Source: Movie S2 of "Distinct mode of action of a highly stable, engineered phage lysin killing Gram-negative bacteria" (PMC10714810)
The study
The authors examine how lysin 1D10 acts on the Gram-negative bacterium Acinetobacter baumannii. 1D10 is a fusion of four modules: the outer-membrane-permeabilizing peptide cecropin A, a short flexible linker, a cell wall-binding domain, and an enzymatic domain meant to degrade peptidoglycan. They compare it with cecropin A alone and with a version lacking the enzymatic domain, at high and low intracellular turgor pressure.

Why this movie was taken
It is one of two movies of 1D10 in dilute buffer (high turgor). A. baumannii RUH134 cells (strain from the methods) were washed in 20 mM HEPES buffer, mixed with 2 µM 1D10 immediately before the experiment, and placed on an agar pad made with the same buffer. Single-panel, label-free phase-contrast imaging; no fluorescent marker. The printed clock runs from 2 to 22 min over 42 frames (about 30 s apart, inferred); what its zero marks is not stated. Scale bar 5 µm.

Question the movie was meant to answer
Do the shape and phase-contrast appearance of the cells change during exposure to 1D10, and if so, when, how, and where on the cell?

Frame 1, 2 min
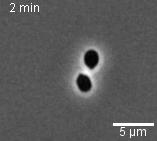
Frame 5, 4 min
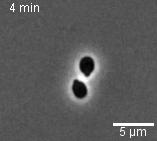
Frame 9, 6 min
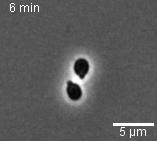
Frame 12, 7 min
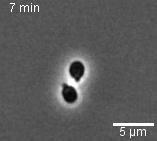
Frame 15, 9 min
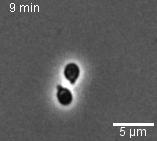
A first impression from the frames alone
Each cell yields at a single site, near the pole facing its neighbour, and nowhere else. Seen: between 2 and 6 min both cells develop one protrusion each, almost together, on the ends nearest each other; flanks and outer poles stay smooth to 22 min. Background: 1D10 is applied from all sides, so uniform wall cutting would not by itself predict a single shared location. Inference: if the cells are sisters, these are new poles, and recently built or split septal wall may be weaker, better bound by the cell wall-binding domain, or rich in active host hydrolases that add to the enzyme. An alternative is that the narrow gap changes local 1D10 supply. The pole was already tapered at frame 1, so pre-existing geometry could also set the site.

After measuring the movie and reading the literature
Engineered lysin makes each cell bulge at one end
In one pair of bacteria exposed to an engineered wall-cutting enzyme, both cells push out a single small bulge at the end facing the partner; four other cells bulge near mid-length instead, so the weak spot is probably where division is occurring or has just occurred, as the source paper largely already says.

What could not be tested comes first: no division was filmed, so the claim that these bulges form at new poles rests on the arrangement of a single pair.

Two Acinetobacter cells lie end to end under the lysin 1D10 in dilute buffer. In both (2 of 2), one projection grows on the end nearest the partner. By frame 15 it has lengthened by 0.14 µm in the upper cell and 0.33 µm in the lower, while outlines facing away changed by at most 0.04 µm. The same measurement on a facing pair treated with the enzyme-less construct found at most 0.02 µm anywhere. The observation is real, with limits. The upper cell already protruded by 0.22 µm in frame 1, so onset was missed. The projections also sit about 20-25 and 50-55 degrees off the line between the cells.

The other movie of this treatment helps interpret it. In 4 of 4 trackable cells the largest growth, 0.20-0.39 µm, lies within 15% of half-length from midcell, and a fifth, late-entering cell has a waist projection. Six control objects show at most 0.06 µm by the same measure. A neighbour's gap is thus not needed for local bulging. Two partly visible cells at the frame edge show no clear bulge late on; earlier bulges could have faded, but they count against 'every cell'.

The simplest reading is that the division site yields first: the middle of an unseparated cell, and the new pole just after separation. It is an inference. Two inward-facing bulges would occur one time in four by chance, and their off-axis position is not what a failure centred on the new pole would give. Why that site yields is untested. Preferential cecropin entry, weaker wall and active host hydrolases would look alike here. The controls fit a need for the enzymatic domain and turgor, from few cells.

The source paper already reports septal bulging, polar bulging in at most 10% of cells with this movie as its example, and no bulging without the enzymatic domain or in serum. It suggests cecropin prefers septa and new poles. The nearest other paper opened describes a septal preference for LL-37 in E. coli, without wall bulging. What the paper's passages do not mention is that both poles face each other. The leftover idea, that its polar class is its septal class after separation, needs many cells of known pole age.

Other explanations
1. Neighbour gap changing local lysin supply, about 8%. For: both S2 bulges on the gap side. Against: 4 of 4 S1 cells bulge near midcell, not toward a neighbour. The S6 pair does not test this, because it lacks the enzyme. Not directly tested: an isolated, undivided-looking single oval cell in 1D10.
2. Pre-existing taper or waist sets the site mechanically, about 12%. For: taper at frame 1, waists in S1. Against: S1 cells with shallow waists also bulge. Overlaps the best explanation, and frame 1 is already about 2 min on the clock, so the taper may itself be early bulge.
3. Random single failure site, about 8%. For: mostly one bulge per cell; n = 2 in S2. Against: midcell placement in 4 of 4 S1 cells, one with bulges on both sides.
4. Halo or focus artefact, below 2%: resolved projections, flat control.
Within the best explanation: cecropin-directed entry versus weaker or amidase-rich septal wall, undecided. The paper reports that the variant without the binding domain has a similar MIC/MBC, which argues that the binding domain is not needed for killing, but says nothing of bulge position.

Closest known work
Nearest: PMC10714810 (opened): same movie; reports polar and septal bulging and proposes septum/new-pole preference of CecA. Left over: the facing arrangement and off-axis position, in one pair.
Its reference 14 (CecA on E. coli) was not found; known only through the paper's summary.
PMC5509375 (opened, passages): LL-37 on E. coli; septating cells permeabilised earlier, labelled peptide starts at the septum. Same site preference; different peptide and species, no lysin, no bulge.
PMC7886145 (opened, one passage): complement pores plus lysozyme turn E. coli from rod to sphere; outer-membrane opening plus wall cutting, but whole-cell rounding.
PMC11851708 (opened, word search only): Artilysin on A. baumannii; no match for bulging, septum or pole.
PMC9549208, PMC4686776 (not opened; search openings only): cecropin-lysin fusions against A. baumannii.

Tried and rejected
Lower-cell ellipse fit before frame 7: axes swapped and fit overshot the inner pole, not used. A check lower-cell profile at frame 20: tracing drop-outs, replaced by the outside-in tracing of a check. Shape-only midcell scores gave false shoulders at 0.4-0.6 in controls, replaced by change from frame 1. That measure loses S1 cell 3 after frame 9-12 when its projection detaches from the mask (0.39 then 0.07 µm). Fig S2 chart not displayable. S5 not opened.

